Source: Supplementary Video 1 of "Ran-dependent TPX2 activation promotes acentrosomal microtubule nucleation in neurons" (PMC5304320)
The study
The authors culture dissociated neurons from embryonic day 18 mouse brains and test what the microtubule-associated protein TPX2 does in microtubule formation and neurite growth, partly by depleting it with shRNA.

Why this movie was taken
It is the control for the TPX2 knockdown movie. A cortical neuron was cotransfected before plating with EB3-mCherry and a non-targeting shRNA, then imaged live after 4 days. EB3-mCherry (shown in greyscale, single panel) binds the plus ends of microtubules and is used to follow their dynamics; the authors measure its speed, persistence and how often events appear in the base, middle and tip of neurites. Filmed on an inverted microscope with a TIRF illuminator, 60x objective. Images were acquired every 500 ms over 2 min; the printed clock runs from 0:00:00 to 0:01:59, and this file has 99 frames, so about 1.2 s per frame. Scale bar 10 µm.

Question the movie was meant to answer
In a control neuron, how does the EB3-mCherry signal behave over time in the soma and along the neurites: where does it appear, how does it move, and how long does it last?

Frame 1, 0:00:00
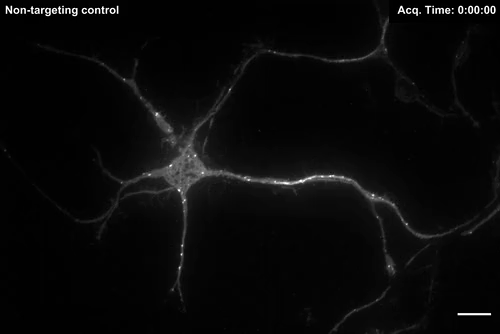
This cortical neuron is building and remodelling the microtubule tracks that support its neurites and carry kinesin and dynein cargo. Each microtubule's plus end alternates between growth and shrinkage. EB3 binds transiently to the freshly added, GTP-rich tubulin behind a growing tip and leaves as that lattice matures, so an EB3-mCherry spot marks a polymerizing end and normally fades when growth stops. Most neuronal microtubules arise away from the centrosome, and in other systems TPX2 promotes their nucleation. With non-targeting shRNA, TPX2 should be intact, giving the baseline for where growth occurs, how fast and how long.

After four days the cell is multipolar, with several branched neurites, the thickest and brightest of which may be the future axon, though EB3 alone cannot establish this. Growing ends already appear throughout the arbor: discrete EB3 puncta sit at the soma margin near neurite bases, along the shafts and near branch points, and are spaced out along the thin unbranched stretch of the neurite below the soma. In the thick process they crowd into a nearly continuous bright stretch, probably overlapping comets in a dense bundle. The soma's diffuse signal is mostly unbound EB3, its dark holes probably organelles that exclude it. One frame cannot reveal direction or lifetime.

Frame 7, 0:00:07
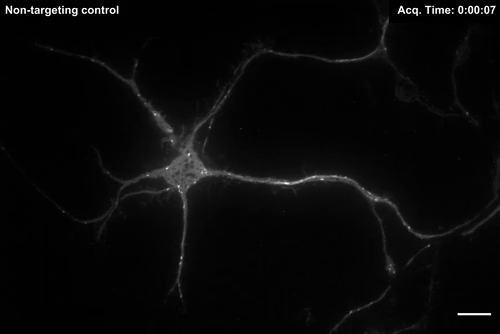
Microtubules are growing in both directions within the neurite below the soma, while the arbor that contains them keeps its shape. Near that neurite's base, one EB3 punctum advances about 1 µm tipward while another, starting farther out, moves about 1.3 µm toward the soma, so the two nearly meet by 7 s. In the distal shaft a second pair closes in the same way, and a third soma-directed punctum between them covers about 1.5 µm before it is lost at 7 s. At roughly 0.15–0.25 µm/s, these runs fit tubulin addition, so some plus ends here point outward and others inward, an arrangement known from young neurites and dendrites in other work [PMC12718633].

The spot at the terminal fork is gone by 7 s, and a new one appears in the thin process beside the upward neurite. Such gains and losses probably mean ends starting or stopping growth, though moving through the thin TIRF-illuminated layer would look the same. Spots also come and go at the soma margin.

The thick process's brightest stretch dims but largely stays put, which suggests that EB3 on the bundled lattice contributes to it, not just overlapping comets as I proposed earlier.

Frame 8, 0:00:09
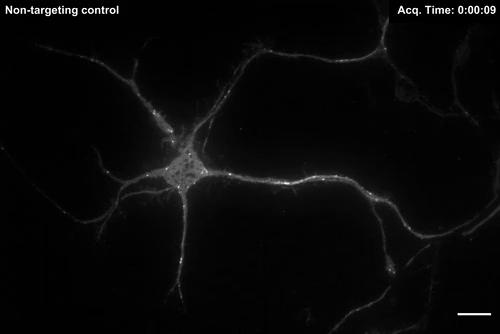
Growing microtubule ends keep approaching each other in the neurite below the soma, which supports opposite polarity there. Its two distal EB3 puncta draw closer still: the one nearer the soma shifts about 0.3 µm toward the tip, while its neighbour shifts about as far back. Each continues the course and the pace it has kept since the start of the movie, so two ends growing in opposite directions explain them better than comets swapping places. The pair near the neurite's base has already merged into one spot.

In the near part of the thick process, a faint punctum brightens almost in place, probably as an end starts or resumes growing or enters the illuminated layer. One farther along edges away from the soma, while the brightest stretch stays put, supporting a lattice-bound contribution. The spot in the thin process beside the upward neurite fades after only seconds, one at the upper soma dims, and another appears in a short side branch to the left.

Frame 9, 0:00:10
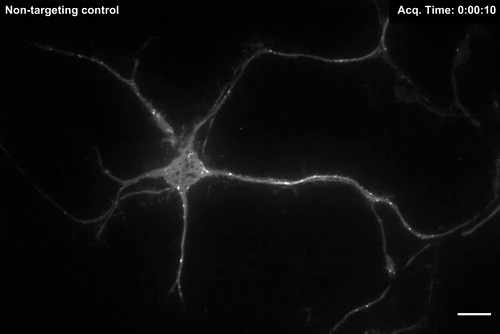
The two opposed plus ends in the distal neurite below the soma now meet, and their EB3 puncta overlap as one bright spot. This completes the approach followed since the start and supports mixed microtubule polarity in that neurite.

Elsewhere changes are harder to trust, because the whole picture, empty background included, brightens by about a fifth within this second. Around the soma's right shoulder, beside the base of the thick process, EB3 still forms a row of puncta where a tight cluster sat before, more than a general brightening would produce. The upper-soma punctum also becomes a small group, so its earlier dimming was not a lasting loss. Puncta fade at the left soma margin and at the near end of the upper-left neurite against the brightening, which makes those losses more convincing, though stopping growth and leaving the illuminated layer would look alike.

The paired EB3 puncta in the upward neurite and the bright one near the thick process's base hold position. At the typical neuronal speed, about 0.2 µm of travel is expected, barely resolvable here, so stillness does not mean pausing.

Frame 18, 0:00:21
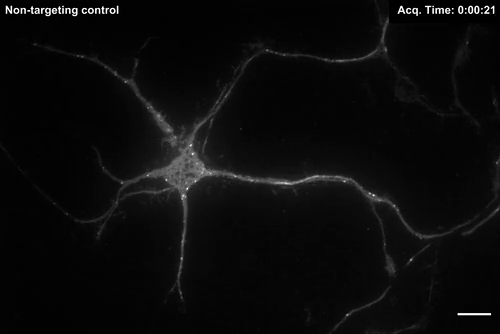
Individual plus ends can now be followed long enough to show growth away from the soma in the thick process and growth in both directions in the lower neurite. In the near part of the thick process, one EB3 punctum creeps outward by roughly 1.4 µm in 11 s, about 0.13 µm/s, the pace expected of tubulin addition rather than fast motor transport. A second lights up ahead of it by about 17 s and also advances. At the soma's corner, the tight cluster resolves into one punctum that stays put and another that edges about 0.8 µm out into the process, so at least one end grows from soma to neurite.

Below the soma, after the two opposed puncta met, one carries on tipward by about 1.6 µm at an unchanged pace. The soma-directed punctum near the neurite's base continues inward by about 1 µm until 19 s, and another short soma-directed run begins in the distal shaft at 18 s. The opposite-direction growth seen earlier therefore persists, with tipward runs in the majority.

EB3 gathers just inside the lower neurite, and a bright group appears at the thick process's distal branch point, so growth persists far from the soma.

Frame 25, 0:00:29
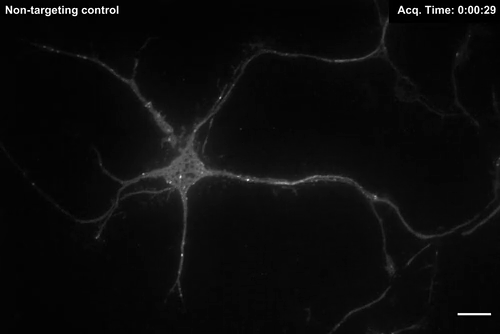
Growing plus ends prove longer-lived than their flickering brightness suggests, and several keep going through these 8 s. In the distal shaft below the soma, an EB3 punctum moves about 1.5 µm tipward at roughly 0.2 µm/s before fading at 29 s. Its course runs back unbroken to the start, so this one end probably grew for nearly 30 s and over 5 µm. The punctum that dominates closer to the soma by 27–29 s is another microtubule, and it creeps toward the soma.

In the thick process, the punctum I followed near the base advances about 1 µm more by 29 s. The bright one at 29 s lies about 3 µm farther out, too far to be the same growing end, so another end has probably started growing or entered the illuminated layer.

The bright cluster at the lower neurite's base and the upper-soma puncta fade, while a spot lights inside the soma and others in the upward neurite and the far-left thin process. The distal branch-point group shrinks to one main punctum. Because the whole cell also looks slightly dimmer, fewer visible puncta need not mean less growth.

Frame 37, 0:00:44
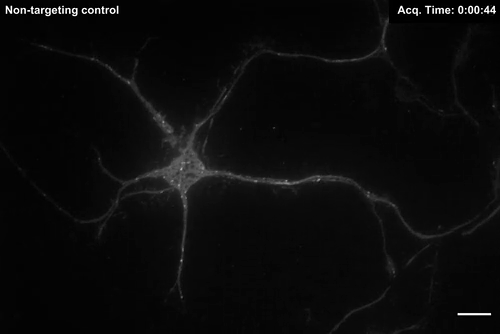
Plus ends that start in the soma grow on into the lower neurite, so its neck relights without any change in the arbor. The neck, whose cluster had faded at 29 s, carries EB3 puncta again by 32 s. One of them traces back to the lower soma at about 19 s and moves a further 1.3 µm tipward between 37 and 44 s, near 0.2 µm/s. Comets arriving from the soma therefore supply at least part of this activity; local nucleation or regrowth of existing microtubules could add to it, and EB3 cannot separate these.

Farther along, other ends grow tipward for the whole interval, including one that runs into the terminal fork. In the thick process, three puncta keep parallel outward courses at 0.1–0.2 µm/s, two of them for well over 10 s. The upward neurite's bright spot also moves outward until about 37 s before it is lost.

Within the soma, several puncta brighten around 41 s and some remain at 44 s. The general dimming, probably bleaching, makes disappearances harder to interpret.

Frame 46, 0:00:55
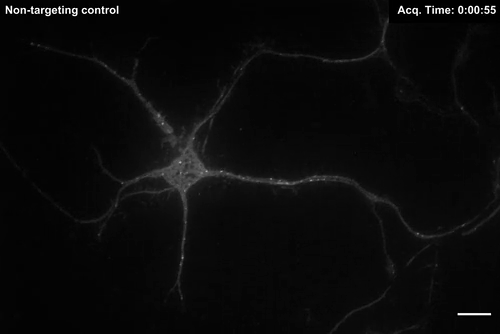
The neuron keeps growing microtubules from soma to tips, and ends near the soma feed the neurites. An EB3 punctum at the soma's lower margin is bright by 46 s and creeps nearly 1 µm into the mouth of the lower neurite by 51 s, near 0.2 µm/s, before it fades. Shoulder puncta come and go at 47–49 s. At the mouth of the thick process, two puncta edge outward by 1–2 µm over the interval, at a pace fitting polymerization into the process.

In the lower neurite's neck, puncta at 51, 53 and 55 s lie too far apart for one growing end, so several microtubules grow there together. In the distal shaft one punctum moves tipward by over 1 µm until about 55 s. A fainter one drifts toward the soma into the path of another tipward punctum, so the spot that sits slightly nearer the soma at 55 s could be soma-directed growth or a replacement.

EB3 also lights the upper-left neurite's tip by 53–55 s and the thick process beyond its branch point, while the branch-point group fades. Growth therefore reaches distal segments, though these spots could be restarted ends or arriving comets.

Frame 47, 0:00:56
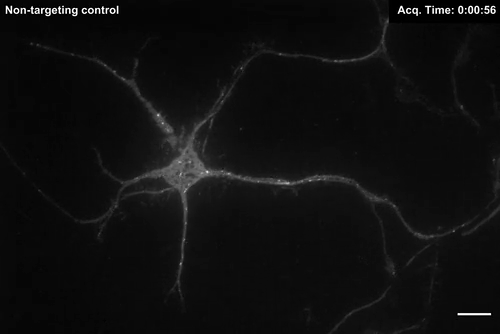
The neuron's growing ends mostly carry on where they were over this second. The EB3 puncta at the mouth of the thick process, in the near part of the upper-left neurite and along the upper shaft of the lower neurite stay within about 0.3 µm of their earlier positions, so these ends could be growing at the usual pace or paused.

The clearest change is in the distal lower neurite, where one EB3 punctum fades and another brightens about 2 µm closer to the tip. One end would have to grow at well over 1 µm/s to cover that, so these are probably two microtubules, the farther one already faintly lit. The fork's terminal spot and the one at the upward neurite's base also fade, while EB3 brightens at the lower neurite's base.

The whole picture, empty background included, jumps about 30% brighter at once. That is a change in the recording or file rather than more EB3, so brightening here need not mean more growth, and losses against it are more convincing.

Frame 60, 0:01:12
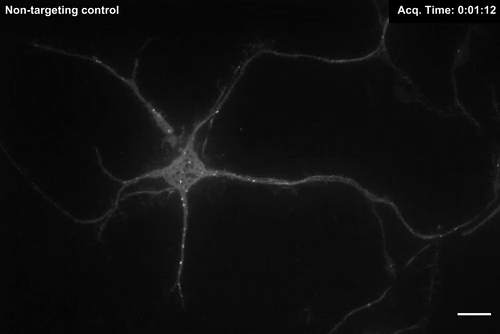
One growing microtubule can now be followed from the soma into the thick process, showing that growth bouts can last tens of seconds. The EB3 punctum at the process's mouth advances steadily outward by about 2 µm between 56 s and 1:09, near 0.15 µm/s, then becomes faint by about 1:12. Its course continues that of the punctum I followed before 55 s, so this end probably grew for nearly 30 s. A second punctum farther out keeps a similar pace from 1:03 to 1:09, so at least two ends extend in parallel away from the soma. Two more run outward in the upward neurite.

In the lower soma, a bright spot creeps about 1 µm toward the lower neurite before it is lost by 1:07, so it was growing rather than flickering. The neurite's neck again lights several puncta, too far apart to be one end, and EB3 relights its terminal fork by 1:07. From 1:08, one punctum in the neck and one in the distal shaft each move 0.6–0.9 µm toward the soma, so inward growth resumes beside the tipward majority.

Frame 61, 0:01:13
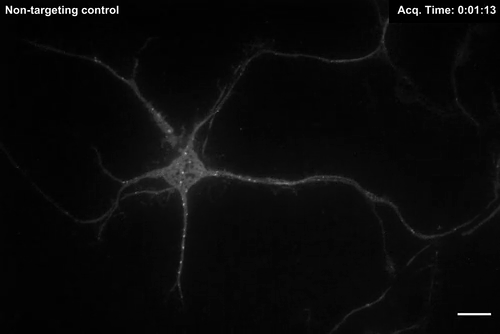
Growing ends mostly continue where they were, while the relative brightness of neighbouring puncta changes within about a second. The whole picture, empty background included, dims by about a fifth at this moment, so gains count for more than losses. In the soma, one EB3 punctum in the middle brightens sharply where only a faint spot sat before, while the one above it dims without moving. Brightening in place suggests that an end resumed growth, gained EB3 or moved into the illuminated layer, rather than arriving from elsewhere.

In the thick process, a bright punctum lights about 1.4 µm nearer the soma than the one dominant at 1:12. That earlier spot survives, dimmer and nearly in place, so two microtubules are involved, not one end growing back toward the soma. In the lower neurite, the main neck and distal puncta stay within about 0.3 µm, as expected for polymerization over one second, while another spot appears beyond the neck, too far ahead to be the same end. The upward neurite's punctum dims without clear movement, so its growth cannot be said to have ended.

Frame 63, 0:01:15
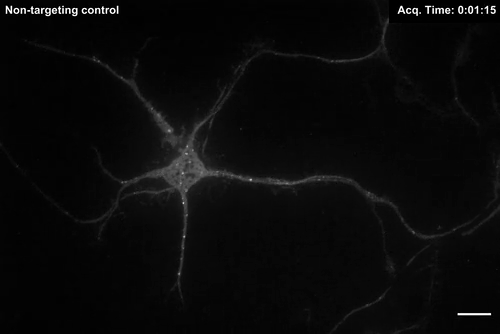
Two plus ends in the lower neurite keep growing toward the soma over these two seconds, against the tipward majority. The EB3 punctum in the neck shifts about 0.4 µm nearer the soma, continuing a run of more than 1 µm since 1:08. In the distal shaft another shifts about 0.7 µm the same way while it fades. Their pace, near 0.2 µm/s or a little more, fits polymerization of microtubules whose plus ends face the soma. Between them and beyond, other ends grow outward, and the punctum just above the terminal fork brightens and edges about 0.3 µm tipward.

In the thick process, the EB3 punctum that lit nearer the soma at 1:13 brightens steadily and shifts outward by no more than about 0.2 µm. The one 1.4 µm ahead of it fades within a second, and so do the puncta at the process's mouth. This supports two separate microtubules: one end probably gains a larger cap or moves deeper into the illuminated layer, while the other stops growing or leaves it. The mid-soma punctum persists, so its brightening at 1:13 was not momentary flicker.

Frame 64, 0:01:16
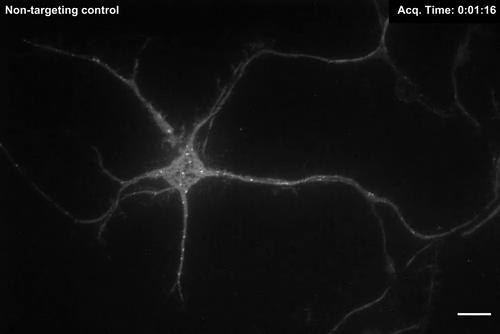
Growing ends already active in the soma's interior carry on, while EB3 becomes clearer at both flanks of the soma. The whole picture, empty background included, brightens by nearly half at this moment, so much of that gain is in the recording. One punctum at the soma's corner beside the thick process and another at the base of the leftward neurite still gain relative to their surroundings, probably because ends there resumed growth, gained EB3 or entered the illuminated layer. The puncta in the lower neurite's neck and just above its fork dim against that trend. Those losses are therefore more convincing, though a dimmer cap need not mean growth has stopped.

In the thick process, the bright punctum I followed from 1:13 persists and shifts outward by about 0.2 µm, near the measurement limit but consistent with polymerization. Mid-soma and upper-soma puncta hold position. The mid-soma one has now lasted about 3 s, showing no resolvable advance, so it could be paused, growing slowly or growing out of the focal plane.

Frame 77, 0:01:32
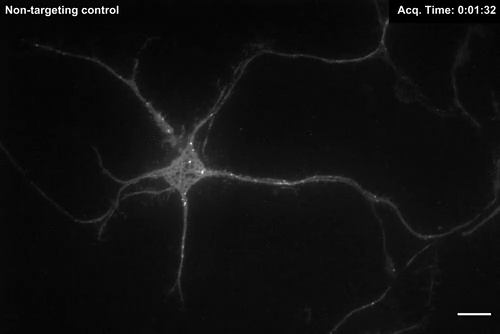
Plus ends extend both away from and toward the soma, while one spot at the mouth of the thick process stays active without moving. In the lower neurite's shaft, an EB3 punctum advances about 2 µm tipward from 1:16 to 1:25, near 0.2 µm/s. The distal soma-directed end I saw at 1:15 continues inward until about 1:20, and in the neck another punctum moves over 1 µm toward the soma between 1:23 and 1:32, a steady course rather than a replacement. In the upward neurite, one punctum lights at 1:21 and another by 1:25, about 4 µm farther out and so probably a different end. The second edges outward by up to 1 µm before dimming at 1:32.

At the soma's corner, EB3 fades by 1:19, relights by 1:25, and remains bright through 1:32 without resolvable advance. Several ends starting growth there in turn, or one growing slowly or out of plane, would fit. The punctum I followed in the thick process from 1:13 is lost by 1:19.

The mid-soma punctum I called stationary drifts about 2 µm toward the lower neurite by 1:27, so it was probably growing.

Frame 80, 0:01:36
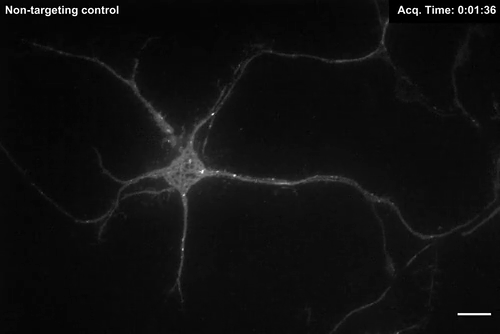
Growing plus ends continue to extend away from the soma, and one in the near part of the thick process gains EB3 as it goes. This punctum is faint at 1:32, brightens by 1:33 and moves steadily outward by about 1 µm by 1:36, near 0.2 µm/s, fitting polymerization with a larger EB3 cap or an end moving deeper into the illuminated layer. The spot at the soma's corner stays bright without advancing, while a fainter one inside the soma seems to close in on it, so comets arriving from the soma may help to keep the corner lit.

In the lower neurite's distal shaft, a punctum about 2.5 µm nearer the soma takes over by 1:33, too far for one end to grow back in a second, then creeps about 0.5 µm tipward, so it is another microtubule. At the neck, the spot dominant at 1:32, which had been growing toward the soma, fades, while a separate one nearer the soma brightens and moves slightly tipward.

The upward neurite's farther punctum brightens again almost in place, so its dimming at 1:32 did not end its activity. The upper-soma and near upper-left neurite puncta fade within these four seconds.

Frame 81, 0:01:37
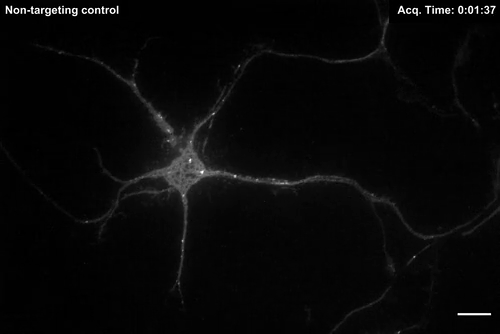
Growing plus ends mostly continue in place over this second, while ends in the soma and distal processes gain EB3. The upper-soma punctum brightens without moving, so the fading I noted at 1:36 was not a lasting loss. The whole picture, empty background included, dims by about 30% at this moment, so a general gain does not explain this. The end probably regained its cap or moved deeper into the illuminated layer. EB3 also lights farther out in the upward neurite and in a thin distal segment near the thick process's far branch, where little was visible before.

In the lower neurite, a faint punctum about 2.7 µm nearer the soma brightens as the dominant one dims. Both were already present and stay within about 0.3 µm, so this is two microtubules changing EB3 load, not soma-directed growth. The thick process's tracked punctum shifts outward by about 0.2 µm, consistent with polymerization but near the measurement limit, and the soma-corner spot stays put. Puncta at the thick process's mouth and in the thin process beside the upward neurite fade, though the overall dimming makes these losses less certain.

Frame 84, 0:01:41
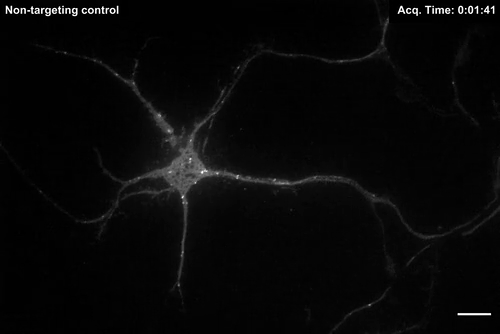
Plus ends keep growing out of the soma, and the long-lived spot at its corner now looks like a site of repeated growth rather than one slow end. By 1:40 a second EB3 punctum lights about 1 µm farther out, while the first stays put, and another brightens just inside the thick process. Local nucleation, regrowth of existing microtubules or comets entering the illuminated layer could all supply them.

Ahead of these, the tracked punctum advances a further 0.7 µm or so in 4 s, near 0.2 µm/s, so if it is the same end it has now grown for about 8 s.

In the lower neurite, the punctum that brightened at 1:37 is lost by 1:38, while the one ahead creeps about 1 µm tipward, confirming two separate microtubules. EB3 gathers almost in place at the neck and brightens at the fork. The upper-soma punctum dims, so its 1:37 brightening was brief. A bright distal punctum near the thick process's far branch also fades, while others light elsewhere in distal segments.

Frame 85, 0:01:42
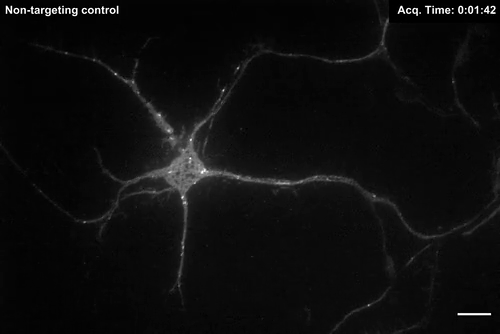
Growing plus ends hold position over this second while EB3 is lost from the near part of the thick process. The soma-corner pair persists, supporting repeated growth there, but the punctum that had just lit inside the thick process fades almost at once. It either stopped growing or left the illuminated layer, so not every end near the soma develops into a long run. The tracked punctum ahead of it dims and moves outward by no more than about 0.2 µm, consistent with continued polymerization, while another farther out is lost.

Beside the upward neurite, two EB3 puncta about 8 µm apart brighten almost in place, as does one at that neurite's base. The first two were already faintly lit, so existing ends probably gained EB3 or moved deeper into the illuminated layer. The whole picture, empty background included, brightens by over a third at this moment, making the thick process's losses more convincing than these gains.

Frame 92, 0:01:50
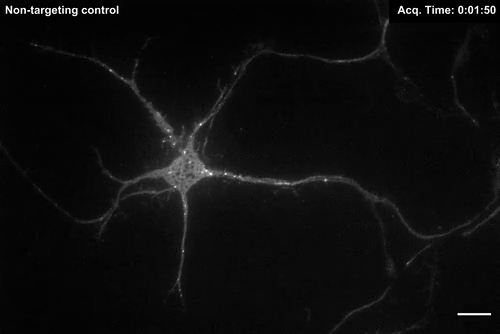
The soma's corner now appears to send growing microtubules into the thick process, which supports the repeated growth I proposed there. Its bright EB3 stays near the corner until about 1:44. By 1:50 two puncta, one behind the other, creep outward at 0.15–0.2 µm/s, and the leading one lies roughly 2 µm or more beyond the corner, a course that fits polymerization. New puncta also light ahead of them. One much farther along appears abruptly at 1:50, so it is another end starting growth or entering the illuminated layer.

In the lower neurite's neck, one punctum creeps about 1 µm tipward from 1:43 to 1:50, near 0.15 µm/s, then dims. Another, about 4 µm ahead, moves the other way, edging 0.7 µm or so toward the soma before it weakens, so oppositely oriented ends grow within a few micrometres of each other.

In the upward neurite, a punctum appears by 1:47 and also creeps toward the soma, by about 0.5 µm, while the two I saw brighten alongside at 1:42 fade, the nearer one first. A mid-soma flash at 1:47 is gone a second later, whereas the upper-soma punctum persists. EB3 also lights the upper-left neurite's tip.

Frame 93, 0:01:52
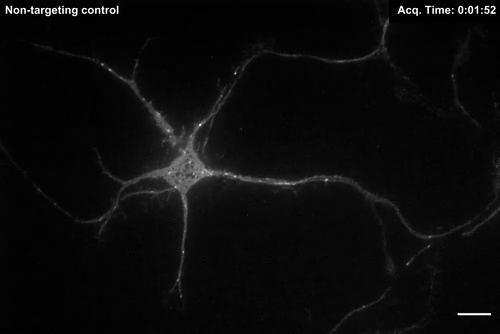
Growth at the soma's corner now falls quiet after staying lit for much of the last half minute, so the site works in bouts rather than continuously. Both bright EB3 puncta there drop to faint spots within about 2 s. The next punctum out in the thick process is over 4 µm away, too far to be either of them, so the outward run I tentatively linked at 1:50 is not seen to continue. These ends probably stopped growing and lost their caps, or left the illuminated layer. The neck of the lower neurite and the upper soma dim too, so part of the change may be optical.

Elsewhere growth continues: the lower shaft's punctum and the one far along the thick process each edge about 0.3 µm tipward, near 0.15 µm/s, fitting polymerization. EB3 brightens in place in the upward neurite and in the upper-left neurite beyond its branch point, while that neurite's tip fades.

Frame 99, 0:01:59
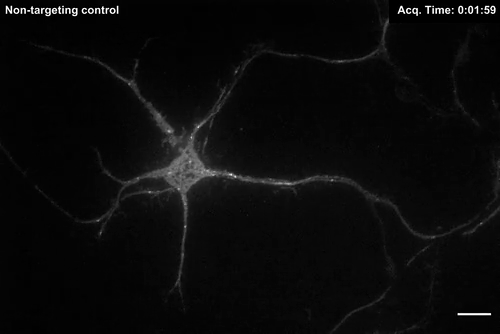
Growth resumes almost at once at the mouth of the thick process. EB3 relights by 1:54 where the leading punctum had been, about 3 µm beyond the corner's older spot, then edges outward and dims from 1:56, so the quiet I noted at 1:52 lasted only about two seconds. Ahead of it, a separate end grows into the process. Its punctum advances outward by about 1.5 µm over 7 s, near 0.2 µm/s, and gains EB3 from 1:56.

In the upward neurite, the punctum that appeared by 1:47 keeps moving toward the soma, covering about 1.6 µm in 12 s. In the lower neurite's neck, a punctum at 1:53–1:54 and another about 4.5 µm tipward overlap in time at 1:54, confirming two microtubules. EB3 also brightens above the fork for a few seconds, then fades. Many puncta dim at 1:59, perhaps partly optically.

Over two minutes, this control neuron kept an apparently stable arbor while its growing ends turned over. Many spots lasted seconds, but clear runs lasted about 10–30 s at 0.1–0.2 µm/s, mostly tipward, with a soma-directed minority. Neurite bases could host local nucleation, but EB3 cannot distinguish it from regrowth or arriving comets, nor this movie alone show TPX2's role.

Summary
This neuron supports its neurites with microtubules whose plus ends alternate between growth and shrinkage. EB3-mCherry binds the fresh tubulin cap, so each punctum marks a probable growing end. At 0:00 growth was already spread through the soma, shafts, branch points and distal segments, and it continued in all of them to 1:59 while the arbor kept its shape.

Most trackable ends extended away from the soma at about 0.1–0.2 µm/s, for example in the thick process (0:44–1:13, 1:32–1:40) and in the lower neurite (0:00–0:29, 1:11–1:44). A minority grew toward the soma at a similar pace. The lower neurite showed them from the first seconds, when opposed puncta met at 0:10, and again at 1:08–1:20, 1:23–1:33 and 1:44–1:50; the upward neurite showed one at 1:47–1:59. Some ends began in the soma and grew into the lower neurite (0:19–0:52) or out of the soma's corner into the thick process (0:10–0:23, 1:41–1:51).

The picture's brightness jumps as a whole at 0:10, 0:56, 1:13, 1:16, 1:37, 1:42 and 1:52, empty background included, so sudden changes at those moments say little about growth.

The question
The movie answers this largely. Where is clear: EB3 puncta appear in the soma and in the base, middle and distal parts of neurites (0:00, 0:29, 1:13, 1:37). How they move is also clear: among straight runs of at least about 9 s and 1 µm, some 30 went tipward and 5 soma-ward in the lower neurite, and 54 and 6 in the thick process, at a median near 0.15 µm/s. Some soma puncta brighten and fade nearly in place, while others drift toward a neurite (1:12–1:27). Lifetime is less certain: many spots last seconds, clear runs last 10–20 s, and the longest about 30 s over 5–6 µm. Ends leaving the illuminated layer, crossing comets and the file's 1.2 s spacing all limit lifetimes. One control neuron cannot show TPX2's role.

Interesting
1. The soma's corner beside the thick process holds a stationary EB3 spot early on, becomes much brighter at 1:25–1:42 and then releases two outward runs (1:41–1:51). It could be a local nucleation site, a place where shrinking microtubules are rescued, or a gate for comets arriving from the soma, one of which may approach at 1:30–1:38. I am sure of the activity but unsure why. Imaging γ-tubulin or augmin with EB3 and labelled tubulin, with and without depleting them, would help separate these.

2. Microtubule polarity is mixed but mostly plus-end-out. Inward runs are convincing in the lower neurite and relatively frequent in the upward one, though overlapping processes blur the latter. They are few in the thick process, which fits an axon-like identity. In rat hippocampal cultures, most young neurites also mix polarities while one or two are almost uniformly plus-end-out [PMC12718633]. I am confident of the inward runs, less so of the difference between neurites. Full-rate kymographs from many neurites, followed by MAP2 and ankyrin-G staining, would test it.

3. The outer part of the thick process and the branch descending from it lose more than half of their signal relative to the soma between 0:00 and 1:59, whereas the upper-left and left neurites keep theirs. The local fade is clear and is not confined to the branch. EB3 may leave the lattice of bundled microtubules there, the process may lift from the glass, or it may bleach faster than soluble EB3 is resupplied. A membrane or volume marker with alternating TIRF and widefield imaging would decide.

